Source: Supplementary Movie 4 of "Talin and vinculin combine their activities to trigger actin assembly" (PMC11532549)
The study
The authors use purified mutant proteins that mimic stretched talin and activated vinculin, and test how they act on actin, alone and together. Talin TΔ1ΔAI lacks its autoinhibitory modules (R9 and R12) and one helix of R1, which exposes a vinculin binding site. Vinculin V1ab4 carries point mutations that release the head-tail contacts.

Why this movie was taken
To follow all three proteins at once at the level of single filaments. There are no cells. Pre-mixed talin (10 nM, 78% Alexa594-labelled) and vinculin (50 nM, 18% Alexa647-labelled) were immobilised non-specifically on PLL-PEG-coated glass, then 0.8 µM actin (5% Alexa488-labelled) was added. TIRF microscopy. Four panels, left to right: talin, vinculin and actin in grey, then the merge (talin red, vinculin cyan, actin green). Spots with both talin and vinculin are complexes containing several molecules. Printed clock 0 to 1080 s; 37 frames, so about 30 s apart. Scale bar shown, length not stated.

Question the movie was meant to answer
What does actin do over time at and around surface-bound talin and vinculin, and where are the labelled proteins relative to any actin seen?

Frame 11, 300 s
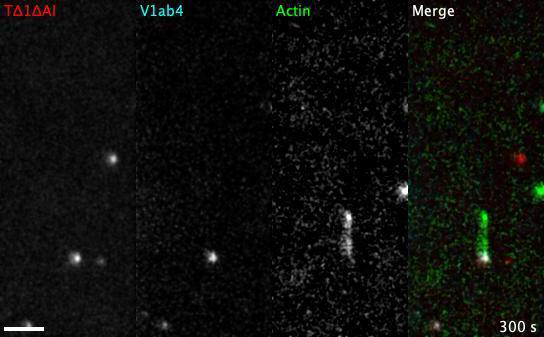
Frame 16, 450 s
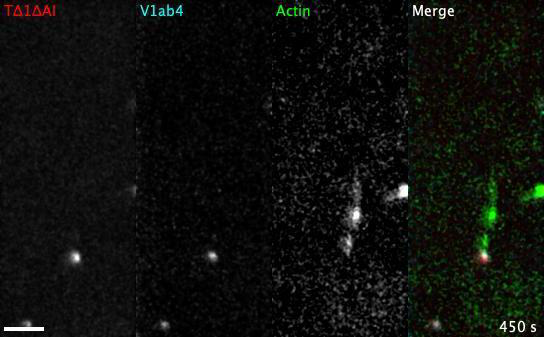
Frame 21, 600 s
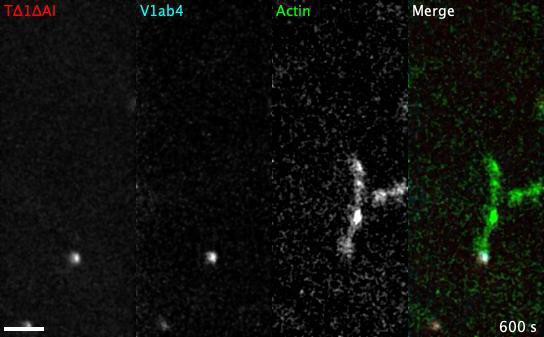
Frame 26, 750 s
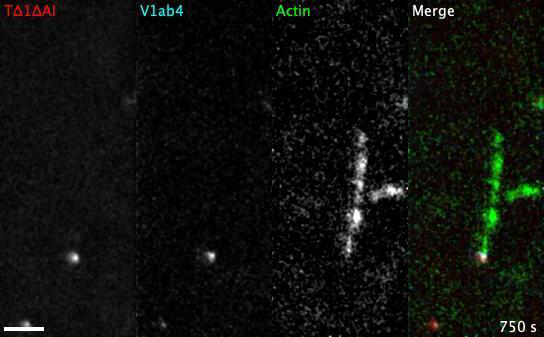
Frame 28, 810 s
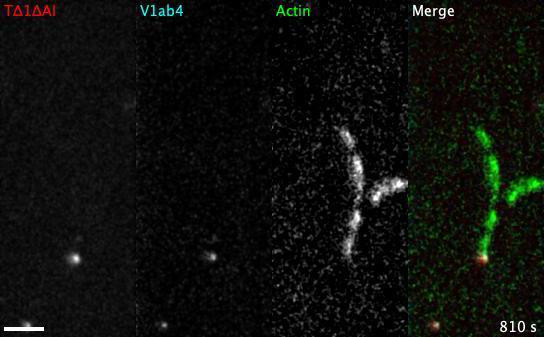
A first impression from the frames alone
Actin node keeps its distance from the anchor while the filament lengthens about fourfold beyond it. Seen: from 300 s the bright actin node stays about one scale bar from the talin-vinculin spot, while the contour grows from about 1.1 to 4.5 bars. Fainter speckles farther out also hold their distances. Established: at 0.8 µM actin, sustained elongation is expected at barbed ends. Inference: little or no actin is inserted at the complex, so the complex probably holds the filament at or near its pointed end, or along its side close to that end, and leaves the barbed end free. This would suit a nucleator that stays attached and argues against processive or capping attachment at the growing end.

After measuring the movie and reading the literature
Filament grows at its far, free end
In one filmed filament, a bright mark stays a fixed distance from the talin-vinculin spot while the filament lengthens about fourfold at its other end, so new actin is added far from the spot, as the authors themselves report from this same movie.

What cannot be tested comes first: this movie has no polarity marker, capping protein or second actin colour, so which end is barbed is inferred. What can be tested is where actin is added. If subunits entered at the talin-vinculin spot, a bright mark inside the filament would be pushed away; if they enter at the far end, it stays put.

It stays put. With the filament straightened from the talin spot and marks tracked freely, the bright node lies 43.7 px away (scale bar 40 px) in frames 11-37, with slope 0.0002 +/- 0.0010 px/s. The tip meanwhile advances at 0.191 px/s, from 49 to about 190 px. Marks at 76, 94 and 125 px are also fixed. Artificial outward drift of only 2% of the tip rate is detected by the same tracker. The node swings sideways by about 12 px at constant distance, so it belongs to the filament and not the glass, and it carries no detectable talin or vinculin.

Some measurements lean the other way. The faint mark nearest the complex drifts 2.9 px, and late frames are shifted by 2 px against middle frames. The anchor itself drifted by a similar amount, and the node over the whole period did not move, so I treat this as tracing error. The tip also stalls in frames 12-15 and then jumps.

A second filament, in Movie 5, behaves alike: two marks fixed, tip receding. That makes two filaments. Movie 7 could not be measured. In Movie 6, where the authors describe barbed-end capture, a mark is fixed and the filament does not lengthen in most traced frames.

Polarity: the figure's scale gives about 9 subunits per s per µM, a barbed-end rate, matching the paper's 100 mM KCl values though above its 25 mM ones, and too fast for a pointed end. The first reader's interpretation is supported for the elongation phase; earlier capping by the complex is not addressed. Side versus pointed-end binding cannot be told here.

None of this is new. Fig. 4A is a kymograph of this movie with an arrowhead on this node, and its legend draws the same conclusion. Fig. 4E extends it to 62 filaments, 22 complexes being near the pointed end of newly nucleated filaments; the Discussion, Fig. 6 and the review file specify attachment to the side. The nearest contrast I opened, VopF/L, stays at the pointed end and inserts actin there. Only the numerical ceiling is added.

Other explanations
1. Node is a glass sticking point: against, about 12 px lateral swing at constant distance and four more fixed marks; 0.02. 2. Growth at a barbed end held processively by the complex: the node would have moved about 150 px; measured net 0.2 px, with a control that detects 2%; <0.01. 3. Distal end is pointed and the complex caps the barbed end: too fast for a pointed end at 0.8 µM, and the capped filament of Movie 6 does not lengthen; 0.03. 4. Slow insertion of 1-2% at the complex: the proximal mark's 2.9 px and the +2 px shift point that way, but the node itself gives 0.2 +/- 0.8 px and the anchor drifted by a similar amount; 0.05. 5. Annealing or overlap makes the growth: the side filament touches only from frame 29 and growth is similar before and after; annealing of one short piece at frames 11 or 16 is not excluded. A tip leaving the TIRF field fits too. Capping by the complex before visible growth (frames 1-4) is a separate phase and is not tested here.

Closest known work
PMC11532549 (source, opened): same movie, same mark, same conclusion. Left as new: only the numerical ceiling on insertion. PMC9674292 (opened in passages): VopF/L nucleate, stay at the pointed end and processively elongate it; same end, but here no insertion is seen at the complex. PMC12674126 (not opened, abstract): villin caps the barbed end of an actin nucleus, comparable only to the capped start proposed by the authors.

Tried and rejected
First node search used the wrong rows (225-262) and tracked the proximal mark; replaced by checks. Fixed-window centroids could hide drift, so marks were re-tracked freely with an artificial-drift control. First Movie 5 trace was cut off by my mask; replaced by checks. The strong band at about 95-100 px in Movie 5 is a bundle crossing the path and was not counted. Movie 6 tracing fails or jumps in some frames: 61-63 px in frames 22-24, 19 in 26, 110 in 37, 127 in 39, because of breaks or a touching neighbour. Movie 7 could not be measured along the filament. Searches for APC/formin and vinculin capping did not return those papers.

